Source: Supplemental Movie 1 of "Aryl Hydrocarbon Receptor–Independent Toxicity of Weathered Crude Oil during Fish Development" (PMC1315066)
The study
The authors expose zebrafish embryos to single polycyclic aromatic hydrocarbons (PAHs) or weathered crude oil. They inject antisense morpholinos (MO) against the aryl hydrocarbon receptors AhR1 and AhR2, or against CYP1A, to test what this pathway does in PAH toxicity.

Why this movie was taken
To compare heartbeat in exposed embryos with and without receptor knockdown. It is live transmitted-light video with no fluorescent marker. Six high-magnification lateral views of the heart follow one another, all at 48 h postfertilization (hpf), anterior left, dorsal at top. Labels mark eye and yolk; arrowheads mark atrium (A) and ventricle (V). Clip 1 is an uninjected embryo in solvent (DMSO), clip 2 uninjected in 28 µM phenanthrene, clip 3 an AhR2 morphant in phenanthrene. The last frame is labelled AhR2-MO with dibenzothiophene (DBT). The available text does not list the other clips; the paper indicates that a combined AhR1 and AhR2 knockdown is included. Treatment is printed at lower left. Frame interval and scale are not given.

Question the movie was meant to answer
How do the atrium and ventricle beat in each treatment, and does receptor knockdown make any difference?

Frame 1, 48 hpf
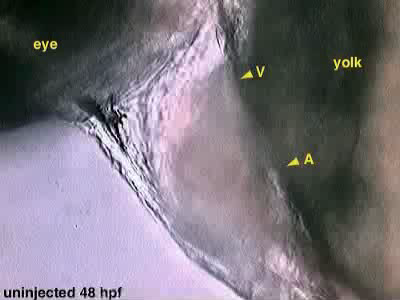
The zebrafish heart at 48 hpf is a newly looped, two-chambered pump with a thin muscular wall lined by endocardium. Normally, pacemaker cells at the venous inflow trigger a wave of excitation through the atrium. The wave slows at the atrioventricular canal, then activates the ventricle, so each atrial beat is followed by one ventricular beat, and blood returning over the yolk is driven toward the head and gill arches. Valves are still immature, so forward flow leans heavily on this ordered timing.

The experiment asks whether PAHs disturb that rhythm through AhR, the ligand-activated transcription factor that induces CYP1A, or by another route, perhaps directly on cardiac muscle excitability. If AhR2 is required, its knockdown should restore the beat; if not, the defect should persist.

This uninjected solvent control supplies the baseline. Its heart sits compactly between the head and yolk, with the ventricle marked dorsally and the atrium lower along the yolk surface. The pericardial region shows no obvious fluid swelling pushing the heart away from the yolk. Unlabelled chamber walls blend into the surrounding tissue, so one still cannot show which chamber is contracting, or its rate or rhythm; those must come from wall motion in later frames.

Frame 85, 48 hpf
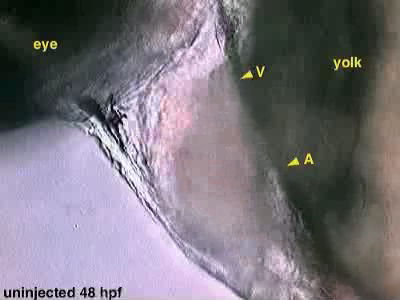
The control heart is beating, and its atrium and ventricle keep one shared rhythm. Its myocardium repeatedly changes the shape of the chambers while the eye, yolk border and body wall stay still. Beside the ventricle label, the blood-tinted region goes from a compact patch to a slim oblique band and back, as expected of a chamber that empties and refills, and tissue by the atrial marker moves at the same pace, about one cycle every 4.7 video frames.

No slower rhythm shows in the ventricular region, so every atrial beat is probably followed by a ventricular one, the normal 1:1 conduction. Underneath, excitation started at the venous inflow pauses in the atrioventricular canal and then reaches a ventricle that has already recovered. Calcium entry triggers shortening, and relaxation lets the chamber refill before the next wave.

The beat is too fast for this video to show which chamber leads, and without a frame interval it gives no beats per minute. The pericardial space does not enlarge. This regular rhythm is the baseline against which dropped ventricular beats should be judged.

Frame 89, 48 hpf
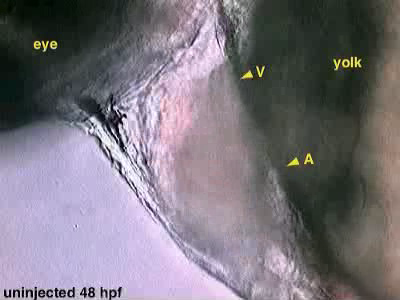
The control heart shows no new contraction here. Its chambers hold one shape to the end of the clip, for longer than one whole cycle of the beat just seen, so the footage is held and the heart has not paused. The slight deepening of the blood-tinted patch along the anterior heart wall is only the held image sharpening, and it says nothing about ventricular filling.

What can be carried forward is the rhythm before this point: atrium and ventricle cycling together, with no ventricular beat visibly missed. That is what an intact pacemaker, a conducting atrioventricular canal and a ventricle that repolarizes in time would produce.

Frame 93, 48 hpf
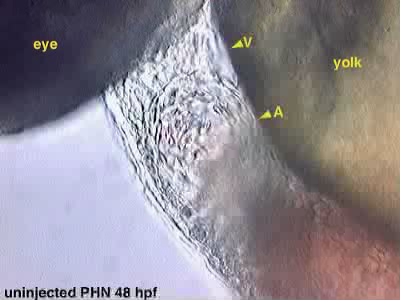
This is now a different embryo, uninjected and exposed to phenanthrene, so the differences are between animals and not a change in the control heart. Both receptors are intact, so any defect here could arise through AhR or without it.

Blood appears to have pooled at the venous side: a broad blood-tinted area lies over the yolk, ventral and posterior to the atrium, where the control showed only a small patch. The marked heart region is only faintly tinted. If a weakened or irregular pump clears blood too slowly, blood would back up upstream of the atrium like this. Position, focus and lighting also differ, so this is only a hint.

In other work, three-ring PAHs such as phenanthrene slow the heart and block atrioventricular conduction; later studies in fish heart cells link this to potassium current and calcium cycling. One still cannot show rate or block; these need the coming wall motion. No gross pericardial swelling is evident.

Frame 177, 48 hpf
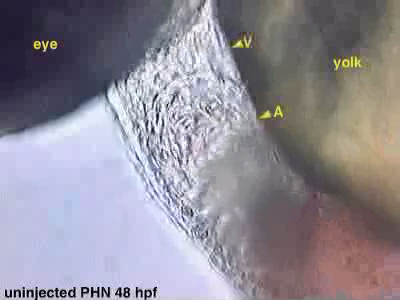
The phenanthrene-exposed heart has lost one-to-one conduction: its ventricle completes one cycle for every two of its atrium. Between the chamber markers, curved contours swell into a rounded outline and dissolve about every 5.3 video frames, which is the atrium filling and emptying. The tissue by the ventricle marker instead repeats only about every 10.7 frames, alternately spreading to the yolk edge and pulling back to leave a clear strip there. The eye, yolk edge and body wall stay nearly still.

Such a steady two-to-one pattern is partial atrioventricular block. The pacemaker and atrium keep working, but every second wave fails to capture the ventricle. One likely reason is slow ventricular repolarization: phenanthrene inhibits the ERG potassium current, including the zebrafish form (PMC8629796), and zebrafish with failing ERG channels drop alternate ventricular beats because the ventricle is still refractory (PMC7844309). Slowed conduction in the canal itself could look the same, since this view shows motion and not voltage.

If the clips share one frame rate, the atrium is slightly slower than in the control and the ventricle beats at less than half the control pace. Blood stays pooled upstream over the yolk, which fits low output but does not prove it. No pericardial swelling develops.

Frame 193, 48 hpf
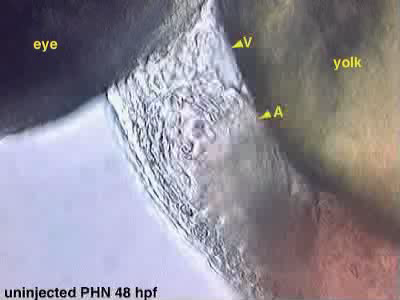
The phenanthrene-exposed heart holds its two-to-one rhythm. The atrium swells into its rounded outline about three times here, while the ventricle goes through only about one and a half of its slower cycles. Beside the ventricle marker, a smooth, clear strip along the yolk appears, fills with textured tissue, then returns, now ending at a sharp notch between the two chamber markers. Ventricular muscle pulling inward would open such a fluid-filled gap in the pericardial sac, and relaxation would close it. Because the gap comes and goes, it argues against fixed oedema.

The steadiness matters. Random weakness of the muscle would give beats of varying size, whereas a fixed dropped beat points to recovery: the ventricle, or the canal, is ready for every second wave and still unexcitable for the one between.

A faint blood tint shifts among the heart walls, but it changes in coarse compression blocks and cannot prove flow direction. Blood remains pooled over the yolk. With both receptors intact, this clip alone cannot say whether the block depends on AhR.

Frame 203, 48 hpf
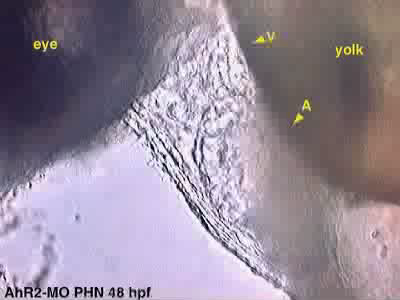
This is a third embryo, an AhR2 morphant in phenanthrene, so the change of scene is not recovery of the previous heart. The morpholino should limit AhR2 protein and so weaken CYP1A induction, while AhR1 remains untargeted. If phenanthrene acts through AhR2, this heart should beat more like the control. If it acts directly on cardiac excitability, slowing or block should persist, and could even worsen if less CYP1A means slower clearance of the compound.

The tissue over the yolk, ventral and posterior to the atrium, is paler here than the deeply blood-tinted pool in the uninjected exposed embryo. That might mean less venous backup, but the embryo's position and lighting differ, so it is not evidence of rescue. A dark, curved contour inside the heart region is probably a chamber wall and gives something to follow. The heart still lies close to the yolk, without obvious gross oedema. Rate and conduction cannot be judged from this one moment.

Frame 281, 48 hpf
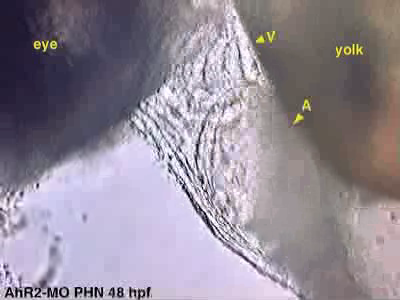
The AhR2-morphant atrium beats fast while its ventricle moves strongly only now and then, so knockdown has not restored conduction in phenanthrene. The dark, curved atrial wall draws back toward the yolk and bulges out again roughly every four to five video frames, close to the control pace. The embryo drifts slightly, but the wall moves relative to the body wall.

Only four times does the tissue by the ventricle marker make a large excursion, broadening into a smooth area against the yolk as the atrium is pushed or drawn far in. These probable ventricular beats are unevenly spaced, separated by about 21, then 33, then 10 frames, or very roughly four, seven and two atrial cycles. Between them the ventricle only rocks a little with each atrial beat, which could be passive filling or displacement.

This is a higher and less regular degree of block than the steady two-to-one of the uninjected exposed embryo. If AhR2 carried the toxic signal, its loss should have eased the block; it has not here. Less CYP1A, and so slower clearance of phenanthrene, could make it worse, though that is a guess, and no unexposed morphant is shown to exclude an effect of the morpholino itself.

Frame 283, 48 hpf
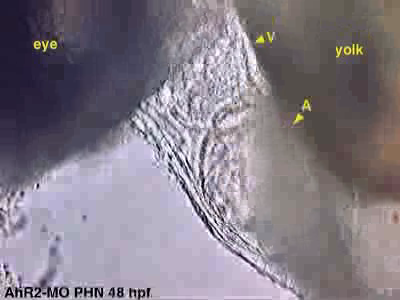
The AhR2 morphant's heart is seen for only an instant here, between large ventricular excursions. The atrium's curved wall draws in slightly toward the yolk, and the ventricular area beside its marker looks evenly cobbled with a rounded ventral edge.

That edge could be the ventricle taking in a little blood as the atrium gives some up, or tissue simply shifting into the space. The change from folded to cobbled texture cannot be trusted as relaxation of the ventricular wall, because the whole scene, including the water outside the embryo and the yolk, darkens abruptly at this moment.

No full ventricular beat occurs in this interval. An atrium moving without a large ventricular response is what block would look like, but one moment cannot show it.

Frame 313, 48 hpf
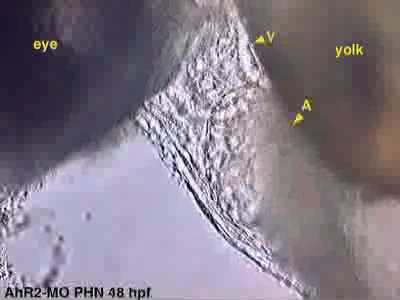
The AhR2-morphant ventricle makes one more large excursion while its atrium beats several times, so conduction in phenanthrene is still failing. The atrium's curved wall draws toward the yolk and domes outward again every few frames. Once, the atrium domes fully, then is drawn far in as the ventricular tissue spreads broadly against the yolk. This beat follows the previous one by about 18 frames, very roughly four atrial cycles, and no other comes before the picture holds still at the end.

The smaller trade of volume on the remaining atrial beats, with the cobbled ventricular region lengthening ventrally as the atrium retracts, is therefore a poor sign of ventricular activation. A quiet ventricle would take in some blood, or be displaced in the tight pericardial space, without contracting.

The changing spacing between ventricular beats suggests that recovery after each beat, or conduction through the canal, sits close to failure. Complete ventricular arrest is excluded, and so is normal one-to-one rhythm.

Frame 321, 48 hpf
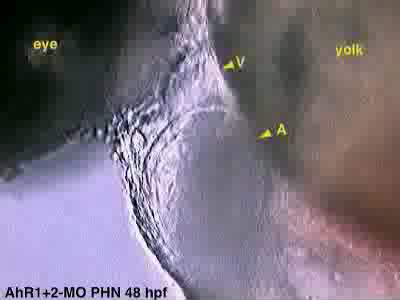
This is a fourth embryo, a double AhR1 and AhR2 morphant in phenanthrene, so its different heart shape is not a change in the previous animal, whose last frames show no new movement. Targeting both receptors closes the gap left by the AhR2 morphant, in which AhR1 might have substituted. In other work AhR2 is the main dioxin-responsive zebrafish receptor, so AhR1 was an unlikely backup. If rhythm defects persist here, a route independent of these receptors, probably direct action on cardiac excitability, gains support.

The atrium is probably full and relaxed: a smooth wall domes from the junction with the ventricle toward the body wall, around an even grey interior. A fluid-filled pericardial space could look similar, so wall motion must decide. Blood-tinted tissue lies over the yolk at the venous side, as in the uninjected exposed embryo, which hints at backup. This one moment shows neither beat nor block.

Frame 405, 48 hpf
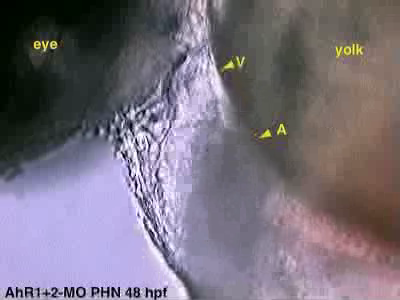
The double morphant shows severe atrioventricular block in phenanthrene: its atrium beats fast while its ventricle answers only rarely. The thin atrial wall pulls away from the body wall toward the yolk and domes back to the junction with the ventricle about every four to five video frames. Body wall and yolk edge barely move, so this is atrial muscle working.

Only three times does the ventricular area change abruptly, broadening along the yolk as the dome beneath it vanishes, each time just after the atrium has reached its fullest, sharpest dome. These probable ventricular beats are about 34 and 23 frames apart, or roughly five to eight atrial cycles each. On the beats between, the pale tissue beside the ventricle marker merely lengthens a little ventrally when the dome drops, which fits blood entering, or displacing, a ventricle that does not fire.

The atrium's pacemaker therefore works well and the fault lies at or beyond the canal. With both receptors targeted the block is no milder than in the uninjected exposed embryo, and looks worse, which argues against either receptor being needed for it. Knockdown by morpholino can be incomplete, so a remnant of receptor is not excluded. Blood-tinted tissue persists at the venous side.

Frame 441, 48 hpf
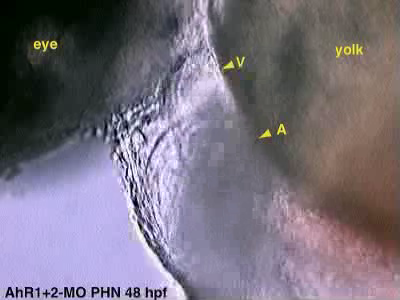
The double morphant's block persists: two more ventricular beats come about 24 frames apart while the atrium cycles roughly five or six times between them. The dark curved atrial wall draws in toward the yolk and bulges out again, passing through nearly the same shapes. Each ventricular beat again follows the fullest atrial dome and shows as a sudden broadening of the pale tissue along the yolk, then the quick atrial rhythm resumes alone. The picture holds still at the end, which is not cardiac arrest.

The pacemaker at the venous inflow thus drives the atrium without either receptor at full level, but most waves do not capture the ventricle. The ventricular beats could be the few waves that get through, or a slow escape rhythm arising below the block; motion alone cannot separate them, though their regular link to a full atrium favours conduction.

The small lengthening and shortening of the pale strip on every atrial cycle is probably passive. The grey area beside the atrium shifts far less than its wall, so it may include out-of-focus tissue. Blood-tinted tissue still lies at the venous side, with no sign of clearing.

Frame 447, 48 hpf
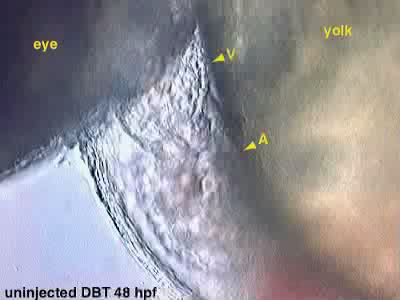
This is a fifth embryo, uninjected and exposed to dibenzothiophene (DBT), so the new heart shape is not a change in the double morphant. DBT is a three-ring compound like phenanthrene, with sulphur in its central ring. In other work both slow the zebrafish heart and cause atrioventricular block, which suggests a shared action on cardiac excitability. With both receptors intact, this heart is the reference for the AhR2 morphant in DBT: a similar defect there would argue against AhR2 as the route.

Cobbled tissue runs continuously from the ventricle marker ventrally past the atrium, probably chamber walls and packed blood cells, with no clear boundary between chambers. A narrow clear space separates it from the body wall near the head, without gross oedema. Blood-tinted tissue lies at the venous side, as in the phenanthrene embryos, but it could be normal inflow. Beat and conduction need the coming wall motion.

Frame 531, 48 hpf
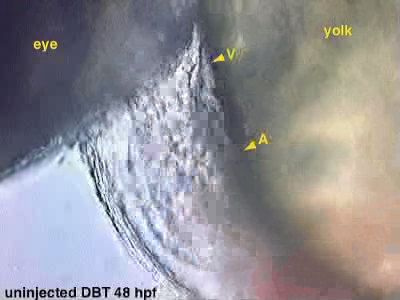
The DBT-exposed heart has steady two-to-one block: its atrium contracts about every 6.2 video frames and its ventricle completes one cycle about every 12.5. The atrial wall draws far back toward the yolk, opens a wide clear pericardial gap, then returns and nearly closes it. The body wall stays still, so atrial shortening and refilling explain this, and the gap is not fixed oedema.

The ventricle behaves differently on alternate atrial contractions. On one, as the atrium empties, the ventricle swells into a broad cobbled chamber with a smooth wall bulging toward the body wall, once with a clear blood tint, so atrial blood is very probably entering it. It then shrinks as the atrium refills. On the next atrial contraction the ventricle stays narrow and hardly fills, so that for a moment both chambers are small.

A ventricle still contracted when the next wave arrives would be unable to fill or to fire again. In other work, delayed ventricular repolarization gives exactly this two-to-one capture in zebrafish (PMC7844309), but here it is inferred from motion. If the clips share one frame rate, the atrium is also slower than in the control. DBT therefore disturbs rhythm in a heart with both receptors intact, much as phenanthrene does. Blood remains at the venous side.

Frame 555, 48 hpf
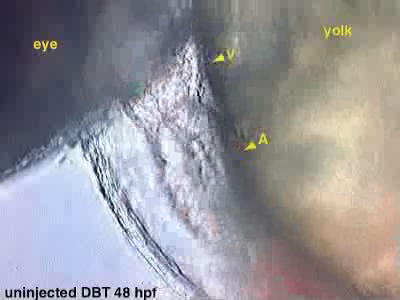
The DBT-exposed heart shows how its two-to-one block works, because each chamber can be followed through whole cycles. Twice, about 12 frames apart, the atrium shrinks toward the yolk and a smooth ventricular wall bulges toward the head-side body wall around a broad cobbled region, meeting the atrium at a notch that is probably the atrioventricular canal. The second time the ventricle carries a clear blood tint, consistent with atrial ejection into relaxed ventricular muscle. After each filling the ventricle narrows as the atrium refills.

Between these two beats the atrium contracts once more, opening the wide pericardial gap, yet the ventricle stays narrow. The same happens at the end, where both chambers are small and the picture then holds. A full atrium cannot be compressing the ventricle at these moments, which favours active and lasting ventricular shortening over displacement.

The unanswered atrial beat thus meets a ventricle that has not yet relaxed, and that is probably also still refractory. Prolonged repolarization would explain it, but slow relaxation or delay in the canal could contribute. Block is partial, since every second wave gets through. Blood persists at the venous side.

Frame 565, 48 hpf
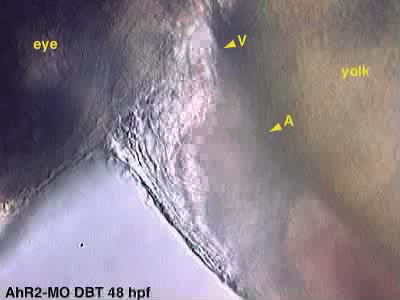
This is the sixth embryo, an AhR2 morphant in DBT, so its different heart shape is not recovery of the previous heart, whose last frames show no further motion. With AhR2 protein presumably reduced, an AhR2-driven defect should ease here. If DBT instead acts directly on cardiac excitability, the two-to-one block of the uninjected embryo should persist, or could deepen if less CYP1A slows clearance of the compound.

The heart itself is probably the pale, textured band running ventrally from the ventricle marker, with its walls blurred and a faint blood tint near the ventricle that suggests some blood reaches it. The smooth grey area beside the atrium marker is more likely out-of-focus tissue or fluid than an atrial interior, since no crisp wall bounds it; wall motion must decide.

Blood-tinted tissue also lies at the venous side, as in the uninjected DBT embryo, but could be normal inflow. No gross oedema is evident, and beat and conduction cannot be judged from one moment.

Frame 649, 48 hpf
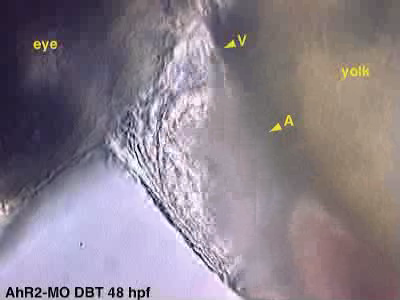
The AhR2 morphant's heart is blocked in DBT too, and the block deepens during this interval. The atrium, whose dark curved wall lies within the textured band, draws toward the yolk and bulges back about every 5.6 video frames, and this pace is kept throughout. The body wall stays still.

The ventricle keeps a slower rhythm. At first it makes a large excursion about every 10 to 12 frames, each just after the atrium's fullest dome: the atrial wall blurs and withdraws while the ventricular tissue spreads ventrally past the notch that is probably the atrioventricular canal. That is one ventricular beat for two atrial beats, four times in a row. Then the next comes only after about 22 frames, or four atrial beats, during which the ventricle merely rocks with the atrium.

A step from two-to-one to four-to-one with no change in atrial pace suggests that recovery time in the ventricle or canal sits near a threshold, so that a small further delay costs more beats. Targeting AhR2 has therefore not relieved the block seen in the uninjected DBT embryo, and for part of the time it is worse. Blood persists at the venous side.

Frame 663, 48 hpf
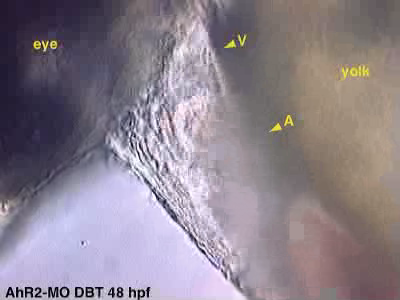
The AhR2 morphant's ventricle beats once here in DBT, about 22 frames after its last, so four-to-one block continues. The atrium first bulges to its fullest dome; then its wall blurs and withdraws as the ventricular tissue spreads ventrally, the probable beat. The atrium next goes on alone, drawing toward the yolk, swelling out and drawing in again, while beside it the ventricular region only lengthens ventrally with a smooth edge along the yolk and faint blood tint gathers at the junction.

That smaller lengthening recurs when the atrium empties whether or not the ventricle fires, so it is probably passive filling or displacement. The contrast between the two kinds of movement is what reveals the dropped beats.

The atrium and its pacemaker keep working with AhR2 targeted, and the fault stays at the canal or in the ventricle. Since the uninjected DBT embryo conducted every second beat without lapses, this morphant shows no benefit from losing AhR2. Blood persists at the venous side.

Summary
The 48 hpf zebrafish heart is a two-chambered pump. Excitation normally starts at the venous inflow, crosses the atrium, slows at the atrioventricular canal and triggers the ventricle. All six clips show different embryos at 48 hpf, so their sequence is not development, and real intervals are unknown.

In the solvent control both chambers share one rhythm, about 4.7 video frames per beat, with no sign of dropped ventricular beats. In phenanthrene, the uninjected heart settles at one ventricular cycle (10.7 frames) for two atrial cycles (5.3 frames). The AhR2 morphant's atrium beats near the control pace, but its ventricle answers irregularly, roughly every two to seven atrial beats. The double AhR1/AhR2 morphant's ventricle answers only about once in five to eight. In DBT, the uninjected heart keeps two-to-one (12.5 and 6.2 frames), and the AhR2 morphant goes from two-to-one to four-to-one.

Atria therefore keep beating in every treatment; the failure is at the canal or in the ventricle.

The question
The movie answers it well for these embryos. Solvent gives one-to-one conduction; phenanthrene and DBT each give partial atrioventricular block with both receptors intact. Knockdown does not rescue: block is of higher degree in both phenanthrene morphants and, for part of the clip, in the DBT morphant. A defect that needed AhR2 should have eased, so the movie supports a route independent of that receptor, and the double morphant makes AhR1 as a substitute unlikely.

Limits remain. There is one embryo per treatment and no unexposed morphant, knockdown is not shown, and atrial counts in the phenanthrene morphants are approximate because their beat is fast for this video. Why knockdown looks worse is not shown; slower clearance with less CYP1A is one possibility.

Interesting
First, in the uninjected DBT heart the unanswered atrial beat meets a ventricle that is still narrow. This fits delayed repolarization: zebrafish with failing ERG channels show the same two-to-one capture (PMC7844309), and phenanthrene inhibits zebrafish ERG current (PMC8629796). Confidence in the motion is high, in the cause moderate. Voltage imaging of both chambers would test it.

Second, ratios change abruptly in the AhR2 morphants while the atrium keeps pace, as if recovery time sat at a threshold. Confidence is moderate. Pacing the atrium at graded rates, and measuring tissue phenanthrene or DBT with and without CYP1A, would test whether higher internal dose explains it.

Third, no exposed embryo shows gross pericardial oedema although rhythm is already disturbed, and blood-tinted tissue lies at the venous side in most. Rhythm failure might therefore precede swelling and cause backup. Confidence is high for the block, low for the sequence and for backup, since views differ. Following beat ratio, gata1-labelled red cells and pericardial area in the same embryos from 36 to 96 hpf would test it.

